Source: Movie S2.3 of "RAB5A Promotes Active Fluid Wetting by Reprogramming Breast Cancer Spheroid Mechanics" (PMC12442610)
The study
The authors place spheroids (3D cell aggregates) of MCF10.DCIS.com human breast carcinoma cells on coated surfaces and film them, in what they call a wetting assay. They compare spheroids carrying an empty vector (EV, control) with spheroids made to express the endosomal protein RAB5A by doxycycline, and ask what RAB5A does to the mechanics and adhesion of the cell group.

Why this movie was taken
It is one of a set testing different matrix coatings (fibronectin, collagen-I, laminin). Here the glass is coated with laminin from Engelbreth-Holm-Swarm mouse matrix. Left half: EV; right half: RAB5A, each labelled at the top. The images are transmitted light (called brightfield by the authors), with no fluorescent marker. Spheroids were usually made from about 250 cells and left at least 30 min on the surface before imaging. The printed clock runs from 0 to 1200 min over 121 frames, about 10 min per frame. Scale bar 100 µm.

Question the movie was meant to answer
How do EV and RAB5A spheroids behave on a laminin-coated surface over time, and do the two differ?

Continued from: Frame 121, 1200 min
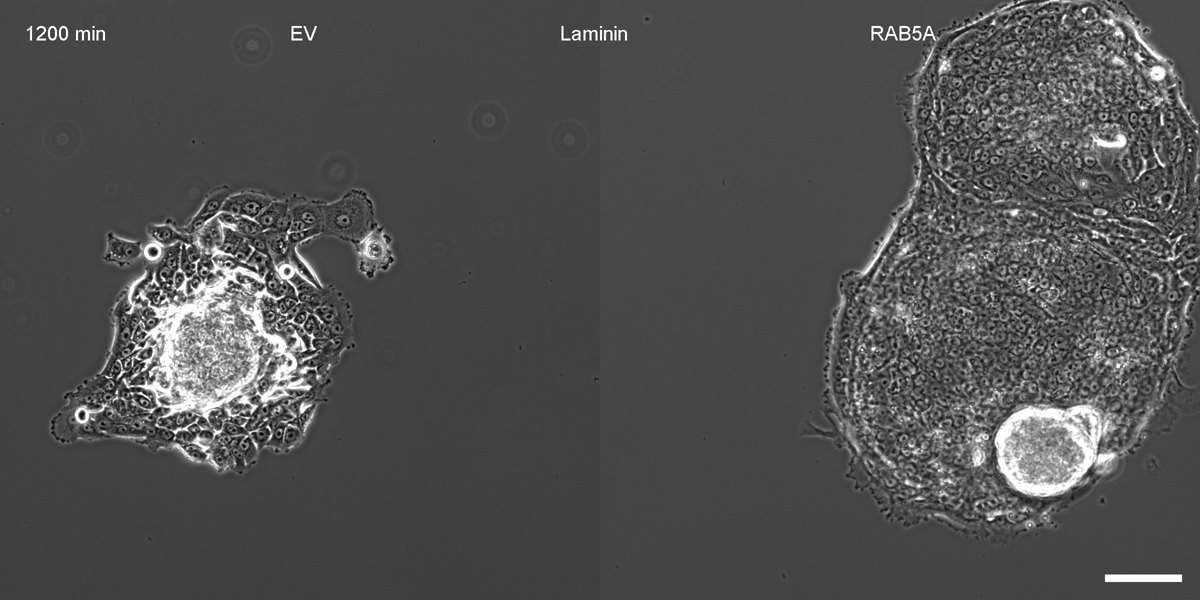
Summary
Cadherin junctions and actomyosin tension hold DCIS aggregates together, while integrin adhesion to laminin and lamellipodia pull them flat. These molecular roles come from other work; the movie shows only shape and movement. Early on, cohesion dominates in both conditions. The EV spheroid grips first: it has one lamellipodium at 0 min, several by 80 min, a flat nucleated cell by 130 min and a nearly free cell by 200 min. Some escapees later rejoin, and by 760 min a ragged sheet surrounds its core. The sheet then grows slowly around thick tissue, with four doublets between 1050 and 1170 min that suggest division; one earlier escapee rounded at 550 min and re-spread with two nuclei. RAB5A spheroids stay round and partly mobile for longer. The large one makes a small lamella at 320-350 min that retracts, and a crawling cell at 560-630 min that does not persist. From 640-710 min it builds a collar, then flattens as a whole behind a continuous front. A second attaches around 850 min, joins it by about 1020 min and collapses into a thin layer by 1170 min. A third RAB5A spheroid never spreads.

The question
The movie answers partly. Both conditions wet laminin, but differently. EV starts hours earlier, sheds individual cells and keeps a thick core (450, 760 and 1200 min). Two RAB5A spheroids start late, then spread as cohesive, nearly flat layers (760 against 1200 min). Final width relative to the start is not far apart, roughly three times for the large RAB5A spheroid and about 2.6 times for EV. The clearer differences are speed once spreading starts (edges advancing about 20 against 5 µm per hour between 870 and 1170 min), core flattening and edge cohesion. The interior of the large RAB5A sheet also moves outward, while the EV core does not. This fits more fluid tissue under RAB5A, but exchange of neighbours inside the cores was not seen. In the companion movies on fibronectin and collagen-I, RAB5A spheroids are already nearly flat by 160 min, so the long delay here is either specific to laminin or due to slow settling of drifting spheroids. One EV spheroid, merging and one non-spreader prevent a firm conclusion about rate, delay or penetrance.

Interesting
1. The smallest RAB5A spheroid stays a bead while its neighbour's sheet advances around it. It may lack access to laminin, express little RAB5A or differ in surface polarity. The observation is certain; the cause is open. Confocal imaging of its base with RAB5A staining, or replating it alone, would distinguish these.

2. Elongated cells line the seam between the merged RAB5A sheets for about 180 min, without obvious mixing. Colliding fronts may compress and align cells, or a supracellular actomyosin cable may form a boundary. I am fairly sure of the seam, unsure about mixing. Differently labelled spheroids, myosin imaging and laser cuts would test this.

3. The EV core moves toward its leading cell cluster between about 400 and 550 min while that cluster's outer edge stays put. A few anchored cells may tow the aggregate through junctions. I am moderately confident; traction force microscopy, or ablating the cluster, would test it.

